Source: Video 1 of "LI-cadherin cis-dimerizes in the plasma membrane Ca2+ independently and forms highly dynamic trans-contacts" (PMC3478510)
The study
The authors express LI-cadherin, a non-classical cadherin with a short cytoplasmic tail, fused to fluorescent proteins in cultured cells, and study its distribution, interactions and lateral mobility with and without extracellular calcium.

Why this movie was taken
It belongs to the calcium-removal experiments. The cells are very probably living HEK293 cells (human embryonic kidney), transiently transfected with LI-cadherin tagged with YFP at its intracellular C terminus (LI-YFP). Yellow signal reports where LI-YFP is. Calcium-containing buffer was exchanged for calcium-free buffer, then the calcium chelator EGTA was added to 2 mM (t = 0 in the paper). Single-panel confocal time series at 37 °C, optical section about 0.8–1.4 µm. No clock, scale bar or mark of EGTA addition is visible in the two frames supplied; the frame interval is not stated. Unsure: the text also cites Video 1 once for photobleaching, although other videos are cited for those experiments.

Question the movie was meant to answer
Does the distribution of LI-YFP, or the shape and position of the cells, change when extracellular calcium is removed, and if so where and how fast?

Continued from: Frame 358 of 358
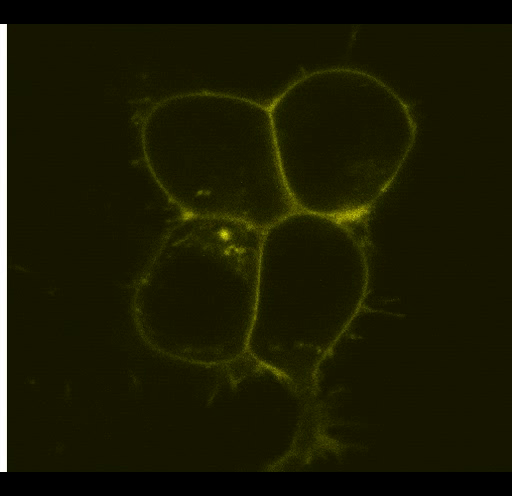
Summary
LI-YFP spans the plasma membrane. Calcium is known to stiffen cadherin ectodomains for trans binding between cells, and LI-cadherin's short tail lacks the usual catenin link to actin. The movie consists of 24 scans, each held for about 15 frames. Through frame 74, LI-YFP is concentrated at the borders of four attached cells, with patches on their free edges. A first, local loss appears in the lower part of the cluster at frame 75. From frame 90 every border dims, the patches fade and the free membranes gain an even line. Border signal is down to about 83% of its starting level by frame 105, 66% by frame 165, 58% by frame 225 and 50% at the end, so redistribution slows but never clearly stops. Loss of calcium-dependent binding probably lets LI-YFP diffuse along the membrane.

From frame 90 the upper cells also round up: their free surfaces bulge, the notch between them deepens to about twice its initial depth below the higher cell's top, and their shared border loses most of its curve and about a tenth of its length. The lower end of that border broadens, and the meeting point of one upper and the two lower cells loosens into a small triangle, but no dark gap opens. The cells remain joined to the end, through residual LI-YFP binding, other adhesion molecules or attachment to the dish. HEK293-type cells' own N-cadherin adhesion is also calcium-dependent (PMC5936767), so it is a weak candidate if calcium is gone.

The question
Partly answered. LI-YFP changes clearly, from borders roughly six times brighter than plain free membrane to about twice, which two membranes lying together could explain. Total signal falls by only a few per cent, so this is redistribution and not bleaching, and no bleached gap appears; focus could contribute. Cell shape changes moderately, by rounding, but the cells keep their neighbours. A second movie of the same paper shows another group of cells whose brightest borders dim in the same way at nearly constant total signal while they stay joined. In two others, a bleached gap in a border refills from its sides, so the protein can move sideways there; their calcium conditions are not marked.

How fast cannot be answered in real time. The change begins between frames 75 and 90 and is about 70% complete by frame 185. The link to calcium rests on the experimental design, because EGTA addition is unmarked and no control without EGTA is shown.

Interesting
1. Most free-edge patches disperse along with contact enrichment, mainly in the scan at frame 90, although one on the lower flank of an upper cell persists. They may be calcium-dependent cis clusters, since no labelled neighbour is visible there. Dispersal is clear; its cause is moderately uncertain. Test: image isolated transfected cells with a second membrane dye through EGTA and calcium restoration, and compare a mutant unable to bind in cis.

2. The outer end of one upper–lower border stays bright and broadens by frame 358. The lower cell's sharp margin meets the border well inside this end, so the patch lies mostly along the upper cell. Overlapping or tilted membrane is more likely than calcium-resistant binding, but I cannot separate them. Test: z-stacks with a membrane dye, then photobleaching recovery there and at neighbouring borders.

3. A compact internal body, absent at frames 1 and 85, emerges around frame 135, dims around frames 225–254 and is brightest from frame 270 on. The average signal of that part of the cytoplasm does not rise, which favours secretory or Golgi signal gathering or moving into the section over net uptake, but endosomal collection of LI-YFP is not excluded. Confidence is low. Test: label surface LI-cadherin with a non-blocking antibody before EGTA, and use endosomal and Golgi markers and a dynamin inhibitor.

